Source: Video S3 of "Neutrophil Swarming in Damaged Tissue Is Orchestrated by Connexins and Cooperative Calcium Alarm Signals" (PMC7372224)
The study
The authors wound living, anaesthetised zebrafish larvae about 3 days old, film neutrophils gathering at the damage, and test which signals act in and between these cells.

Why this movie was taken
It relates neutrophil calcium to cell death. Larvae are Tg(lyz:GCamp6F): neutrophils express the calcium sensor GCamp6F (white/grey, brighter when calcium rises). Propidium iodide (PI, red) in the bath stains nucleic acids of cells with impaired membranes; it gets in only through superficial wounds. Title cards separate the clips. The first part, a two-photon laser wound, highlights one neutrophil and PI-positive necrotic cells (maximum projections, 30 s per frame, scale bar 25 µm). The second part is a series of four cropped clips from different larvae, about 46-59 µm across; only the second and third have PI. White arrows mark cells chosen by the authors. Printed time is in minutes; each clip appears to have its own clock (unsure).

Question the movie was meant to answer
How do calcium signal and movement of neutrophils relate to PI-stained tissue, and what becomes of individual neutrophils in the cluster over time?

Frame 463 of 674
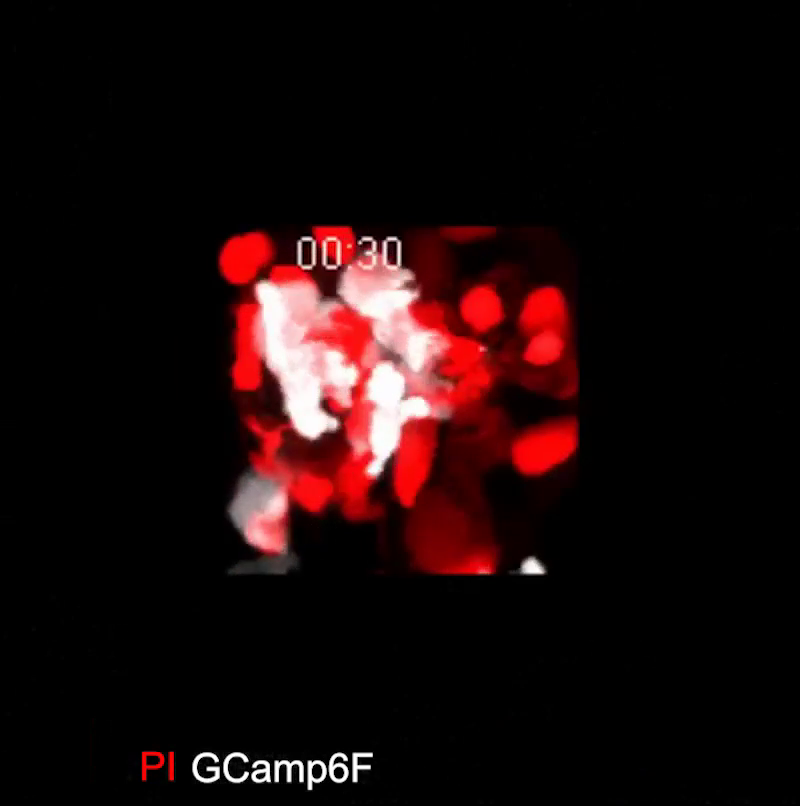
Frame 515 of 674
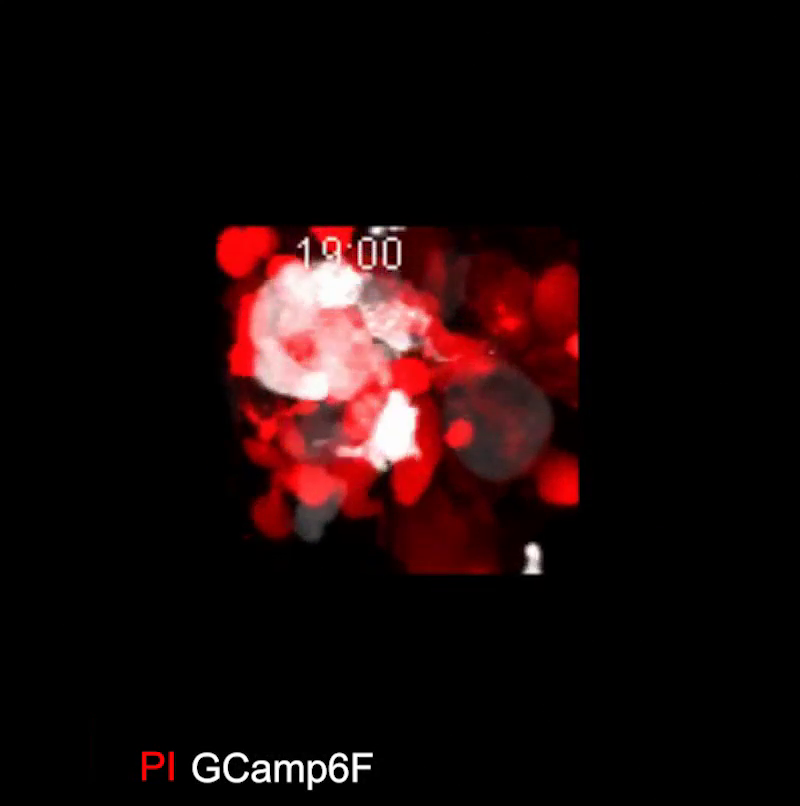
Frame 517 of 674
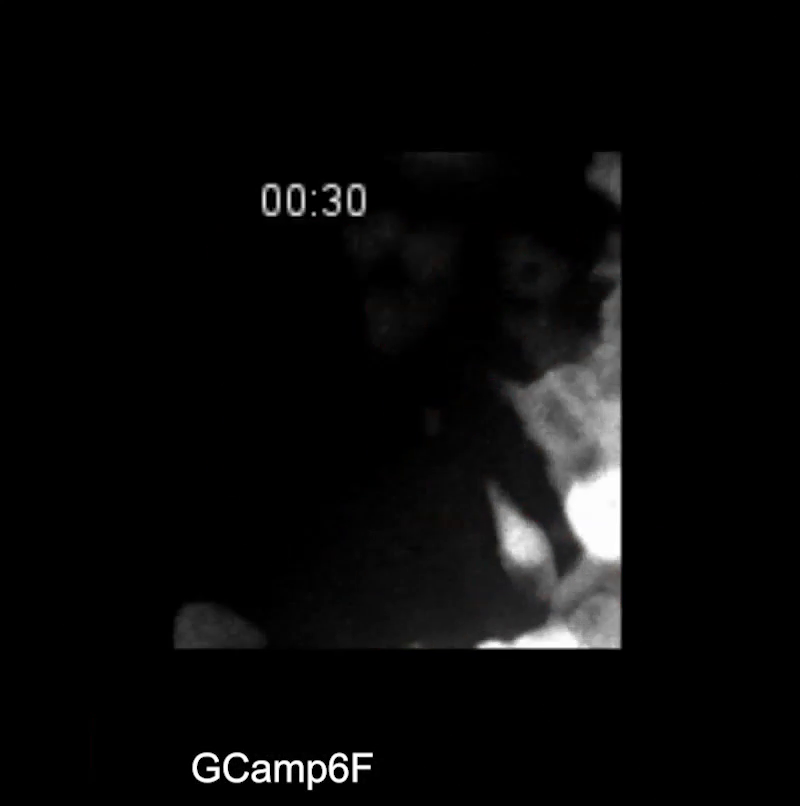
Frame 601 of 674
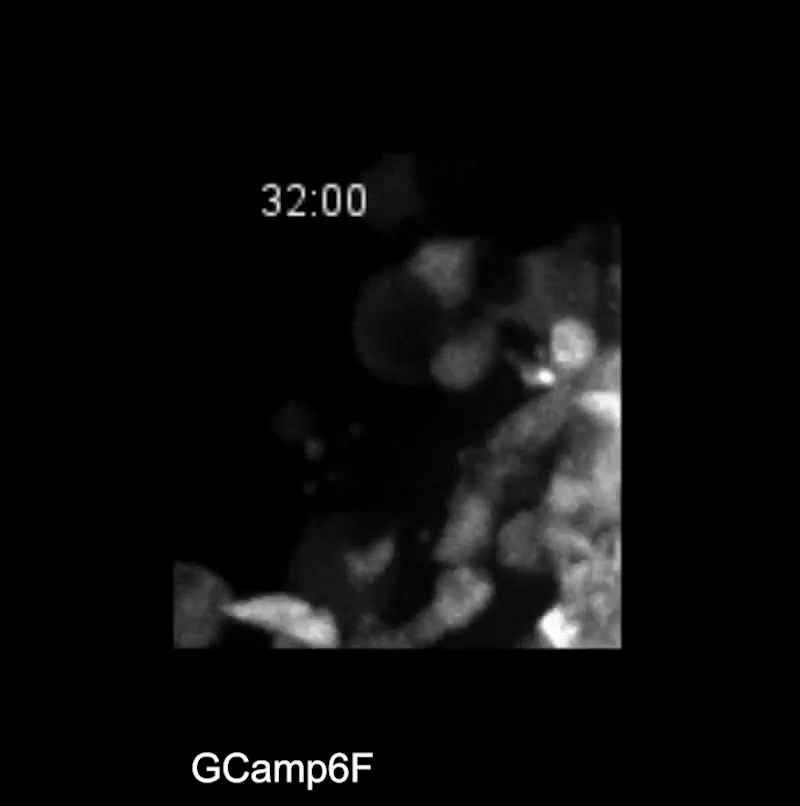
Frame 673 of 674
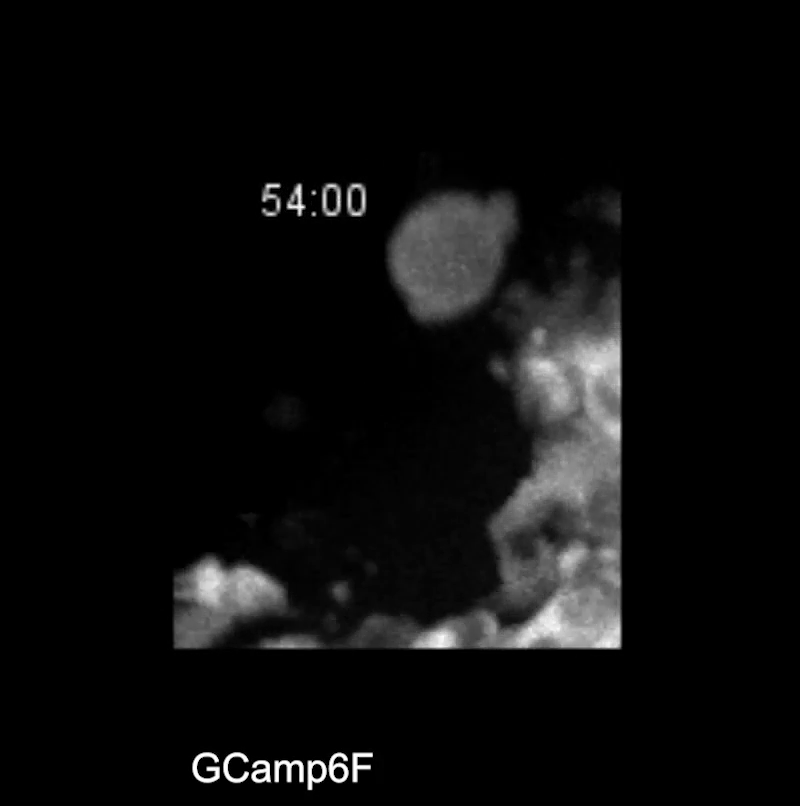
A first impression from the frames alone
Calcium floods in after swelling, not before it. Seen: a very faint round body is present at 32:00 and 35:30, a saturated large sphere occupies that place at 41:00, it is dimmer at 47:30 and absent at 54:00 with small fragments left. Note 20 follows the faint body from about 29:00, at least 10 minutes before the surge. The first larva shows a similar order at 16:30-17:30 (frames 442-443), where an already rounded dim body brightens with little growth. Inference: calcium overload may be a late consequence of failed ion control or of pore opening, not the trigger of swelling. Here the cell then outlived the surge by about 13 minutes, so the surge is not an immediate execution step.

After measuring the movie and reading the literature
Some rounded dying neutrophils brighten again before vanishing
In wounded zebrafish, 4 of 7 measured round neutrophil bodies lit up strongly with their calcium sensor after they had already rounded, but earlier bright phases show that this late flash does not prove calcium comes only after swelling.

What could not be tested comes first. There is no inert volume marker, no z-stack, only every second file frame, and no manipulation of calcium. The cause of swelling and the route of calcium entry are therefore untested, and only timing can be read.

At a laser wound some neutrophils leave the cluster, round up and disappear. In the fourth clip a faint round body keeps its place from about 29:00-30:00 to 40:00, apart from times when other cells hide it. It is 16-30 grey levels, saturated at 41:00, 124 at 42:00, 50-79 until 53:30, and gone at 54:00. A neighbouring sphere, debris and background stay steady, so scaling is not the reason. It probably grew, since its chord widens, but the top edge does not move and fits to the dim body disagree.

I measured seven round bodies in three clips. Four brightened 5-fold or more after rounding; two rose less than 2-fold; one was saturated from rounding to loss. The clearest is a clip-1 sphere: 126, falling to 6, then 94 and 126. Video S2 appears to show the same event at two brightness settings, which rules out a contrast effect but adds no cell. The clip-2 oval could be another cell or movement in z.

The claim 'calcium after swelling, not before' fails as a rule. The clip-1 sphere was bright before it dimmed; ejecting cells are bright while elongated; the target's site was bright just before the dim body appeared. The complete bright-dim-bright order is traced in one body and likely in one more. The long survival after the surge, about 12.5 min, is seen in one body; others vanished within 1-2.5 min. I favour a late calcium rise in cells dying by lysis, at about 55%, with cell identity, z movement and sensor effects as the remaining rivals.

The paper describes ejection, GCaMP loss and PI uptake. Fig 3 shows contact fluxes and Fig S2F begins at the bright stage; other figures were not opened. The nearest known result is macrophage pyroptosis, with calcium entry and swelling minutes before rupture, followed by ferroptosis. Ejected neutrophil balloons are also known in zebrafish. What is left as new is the dim interval and late rise in vivo, in four of seven bodies and without a tested mechanism.

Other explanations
1. Different cells. Target about 15%: 60 s gap, crowding; against it, the centre is within about 0.5 um and the faint body is not left beside the sphere. Clip-2 oval perhaps 40%: nothing there at 14:30, full oval at 15:30.
2. Movement in z into the stack, about 12% overall, highest for the clip-2 oval. Against: the target dims from 253 to 74 in 1.5 min without shrinking; the clip-1 disc stays outlined while dim. Stack limits not seen, so untested.
3. Sensor change without calcium (pH, dilution, recovery from quenching), about 12%. No inert dye. Swelling alone should dim the cell; 8-15-fold is large for pH (established knowledge).
4. Nucleus-free cytoplasmic balloons like those of PMC8298094, not whole cells. Open for the target (no PI in clip 4); the PI-positive nucleus argues against it for clip 2.
5. Display scaling or splicing: rejected for the target and the clip-1 sphere.
6. First reader's model, calcium only after swelling: under 10% as a general rule. The weaker claim that a large rise can come after rounding is supported in 4 of 7.
7. Lysis of the neighbour triggering the target: the middle sphere was present at 41:00 and gone at 42:00 (108 to 10), the surge being visible first; one coincidence, unlikely but untested at 60 s sampling.

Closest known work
Nearest: PMC6294780 (opened by passages), macrophage pyroptosis. Calcium influx before full permeabilisation, swelling up to 50% from about 13 min before rupture, events up to 20 min before rupture. Same: swollen, sealed cell with raised calcium before lysis. Differs: cultured macrophages, known trigger; no dim phase or second rise in the passages read.
PMC8167089 (opened by passages), ferroptosis: sustained calcium, rounding at about the same time, bursting later; with Erastin an additional early calcium rise before rounding, the nearest two-phase parallel. Differs: cultured fibroblasts.
PMC8298094 (opened by passages): balloon-like neutrophil structures thrown from zebrafish swarms; calcium in them not found in the passages.
PMC7372224 (source, opened): ejection, GCaMP loss, PI uptake.
PMC12190224 (abstract only): early calcium rise as a hallmark of regulated necrosis.
Left as new: only the in vivo dim interval followed by a late rise in rounded wound neutrophils, 4 of 7 bodies, with the full bright-dim-bright order traced in 1.

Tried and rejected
Circle fits to the occluded dim target: unstable, range quoted above, not used. Segmented sizes of the dim clip-1 sphere (125-142 px, solidity about 0.8) merge with debris; not used for growth. The clip-2 oval at 15:30 was poorly segmented (121 px, solidity 0.68), so constant size is claimed only from 16:30. My earlier 1.6-1.9-fold volume figure is withdrawn, as edges disagree. Upper-sphere second rise dropped because of the size change. Rescaling tested and rejected. Round-object search of Video S2 refound the clip-1 event; the same search finds the visible spheres in Video S3. mmc4 was not available.

